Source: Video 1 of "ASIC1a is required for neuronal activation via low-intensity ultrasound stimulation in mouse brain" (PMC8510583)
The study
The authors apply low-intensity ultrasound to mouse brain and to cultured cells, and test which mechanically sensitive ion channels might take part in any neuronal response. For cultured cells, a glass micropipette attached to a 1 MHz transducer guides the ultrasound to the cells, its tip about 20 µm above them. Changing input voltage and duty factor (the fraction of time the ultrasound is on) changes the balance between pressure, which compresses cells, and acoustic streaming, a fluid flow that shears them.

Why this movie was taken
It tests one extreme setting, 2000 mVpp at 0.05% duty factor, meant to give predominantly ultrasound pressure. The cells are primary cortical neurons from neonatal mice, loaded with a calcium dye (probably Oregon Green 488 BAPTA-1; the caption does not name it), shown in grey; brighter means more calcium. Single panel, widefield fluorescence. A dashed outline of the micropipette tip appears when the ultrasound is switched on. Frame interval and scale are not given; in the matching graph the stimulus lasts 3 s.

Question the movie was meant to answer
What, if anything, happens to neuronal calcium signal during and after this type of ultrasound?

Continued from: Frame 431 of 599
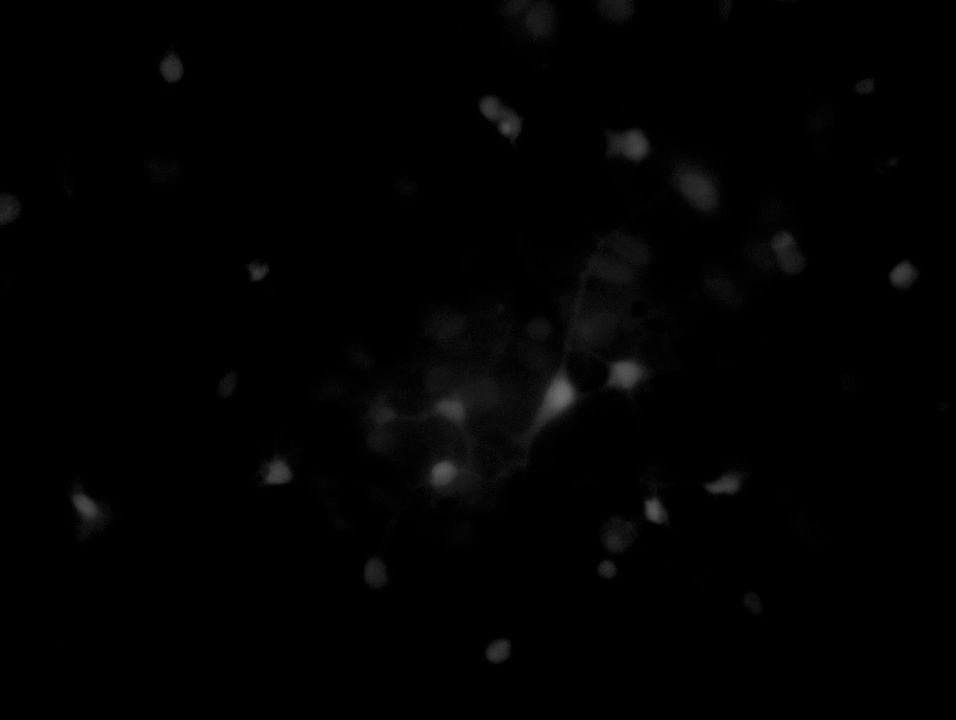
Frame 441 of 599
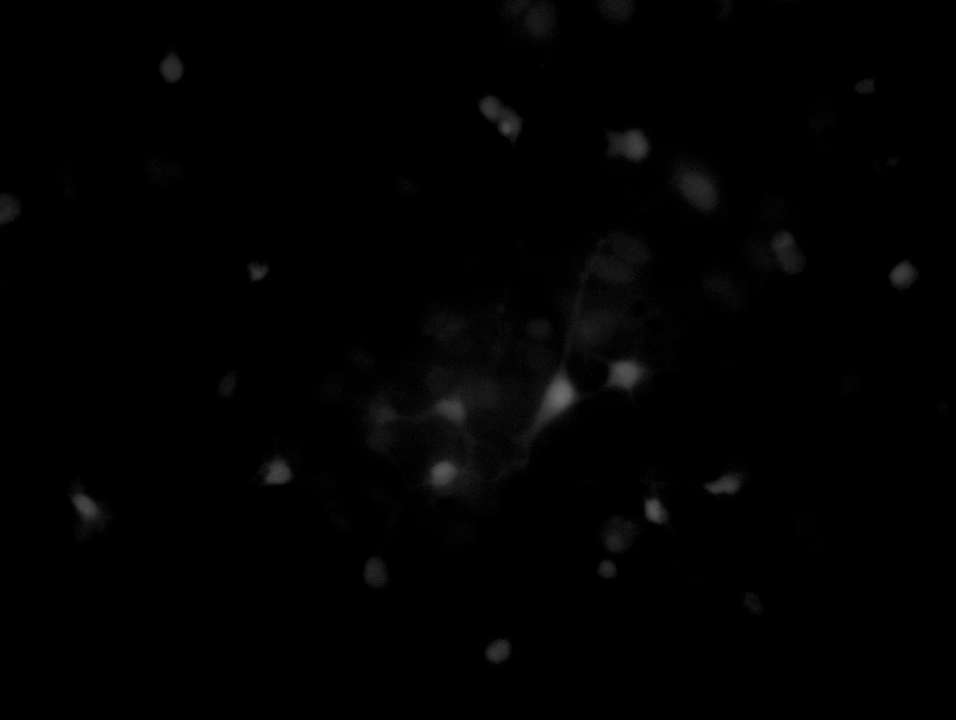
The neurons show no calcium event of their own over these ten frames, about 1 s if the earlier estimate holds. The spindle cell, its bright neighbour, the round soma in the cluster and the small cell where the pipette tip had been brighten by about 3–4% midway and then drop by about 5%, and no rise passes between them.

The pale cells and the finest neurites below the spindle cell become clearer and fainter in the same two steps. Calcium entering a neurite and being pumped out could rise and fall this quickly, but it would not be expected to do so in every cell at the same moment, so this again fits the video refresh.

With the stimulus now about 31 s past, the interval adds only a little more evidence that the cells are intact and that the network is not bursting.

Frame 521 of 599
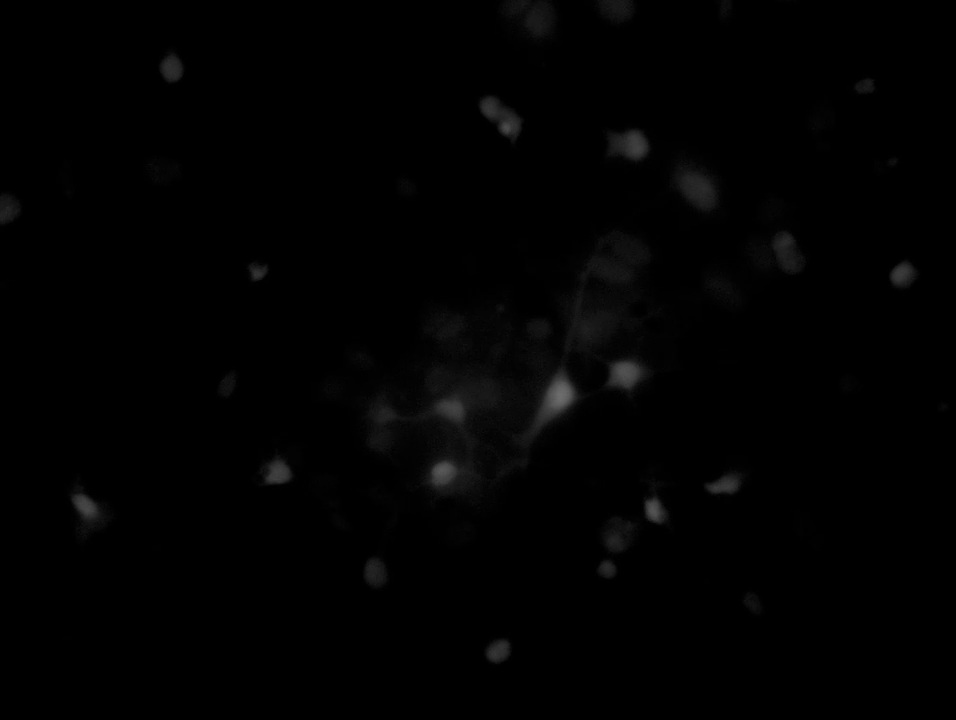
The neurons show no new calcium rise over these 80 frames, roughly 8 s if the earlier estimate holds, which puts them about 39 s past the stimulus. The spindle cell and the round soma in the cluster end at almost the same brightness, the bright neighbour about 2% lower and the small cell where the pipette tip had been about 5% lower, so the slow bleaching continues. The active member of the abutting pair loses about 7% while its partner holds, so its calcium is probably settling. No activity passes from cell to cell.

The fine neurites between the round soma and the spindle cell's thicker process look slightly crisper, without any matching rise in the somata, so this fits the video refresh or focus better than calcium entry or outgrowth.

The intact, attached somata suggest that calcium extrusion and membrane integrity are still sound. They add little about ultrasound itself, because activity this late would probably be spontaneous.

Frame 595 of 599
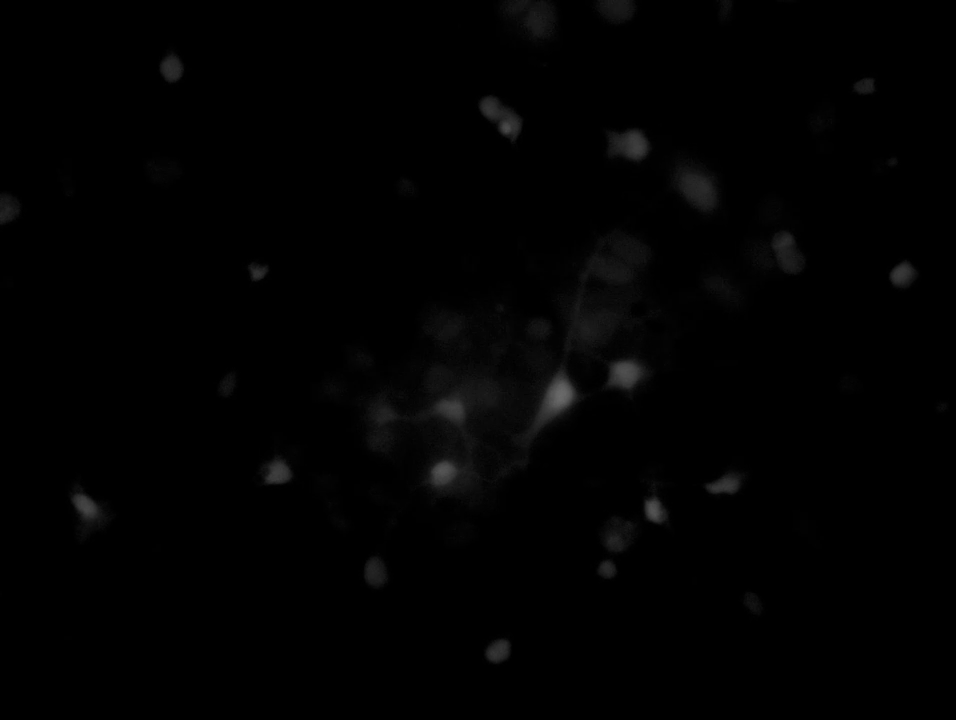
The recording ends with the main neurons quiet and one small peripheral cell active again. The cell that raised its calcium before the ultrasound brightens by about a third a second time, over roughly 2 s around frame 540, and is still partly raised near the end. No neighbour follows. A similar rise in the same cell with and without preceding ultrasound points to spontaneous activity.

Over these 74 frames, about 7 s if the earlier estimate holds, the spindle cell, its bright neighbour, the round soma in the cluster and the small cell where the pipette tip had been lose another 2–4%. Since the first frame they have lost about 12–27%, most simply through bleaching, as cells across the field fade too.

About 46 s past the stimulus, the movie's answer is that this pressure-dominated pulse evoked no strong calcium response, early or late, and left no sign of membrane damage. That fits the idea that near-uniform compression stretches the membrane too little to open mechanically sensitive channels. It does not prove it: the ultrasound was on for only about 1.5 ms in total, and a weak response cannot be excluded. Exposing the same neurons to a streaming-dominated setting, then to high potassium, would help separate these explanations.

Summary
Neurons hold cytosolic calcium low by balancing small leaks against pumps and exchangers. Opening calcium-permeable channels, or depolarizing the cell, normally upsets that balance within milliseconds to seconds. The pipette outline lasts from frame 100 to frame 129; if it marks the 3 s stimulus, frames are 0.1 s apart and the recording lasts about 60 s.

Before onset the network is quiet, apart from one small peripheral cell that brightens by about a third to 40%. During the stimulus the slow fading pauses, and cells near the tip and in the lower cluster gain about 4–7%, a lift that fades within seconds. No wave crosses the group in the 46 s that follow. Two lone events come late: one member of an abutting pair brightens by about 20% near frame 275, and the peripheral cell fires again near frame 540.

The main somata lose about 12–27% over the movie, and the haze and pale cells lose more, so bleaching is likely. Small steps shared by the whole field come from video refreshes. Somata stay attached without abrupt dye loss near the tip, so gross membrane rupture there is unlikely.

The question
Pressure-dominated ultrasound produces no strong calcium response in these cells, during the stimulus or afterwards. The contrast with the companion recordings is clear: at 700 mVpp and 20% duty, cells typically brighten by about half and one by about sixfold, and at 250 mVpp continuous output most rise by roughly 10–25%, all beginning with the outline. Those are different cultures, so responsiveness of these particular neurons is untested.

The 4–7% lift leaves the answer incomplete. It is the only sustained rise shared by many cells in the movie and it begins with the stimulus, but bright somata, pale cells and haze gain similar absolute amounts, which suggests added background light more than calcium. A weak response cannot be excluded.

The movie does not explain the near silence. Near-uniform compression may stretch membranes too little to open channels, but the ultrasound is on for only about 1.5 ms in total. A streaming-dominated stimulus and high potassium on the same cells would help.

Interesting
1. The peripheral cell brightens twice, once before ultrasound and once about 41 s after it, each time over about 2–3 s with a slow decay. I am fairly sure these are spontaneous calcium events; whether the cell is neuronal or glial is unknown. Cell-type markers and tetrodotoxin would test this.

2. An oval cell to the side of the cluster is two abutting cells: one brightens within less than a second near frame 275 while the other does not, and neither changes outline. It comes about 15 s after the stimulus and far from the tip, so it is probably spontaneous. Repeats with and without ultrasound would show whether such events become more frequent.

3. The spindle neuron brightens slowly by about 7% in two phases, near frames 185–225 and 260–310, while its neighbour fades. This could be weak calcium activity or a small focus change; confidence is low. A ratiometric dye would separate them.

4. A round, soma-sized dark area lies between the spindle neuron and its bright neighbour, with a fine process seeming to curve around it. It may be an unloaded or dead cell blocking the haze, or simply a gap. Phase contrast with nuclear and viability stains would tell.

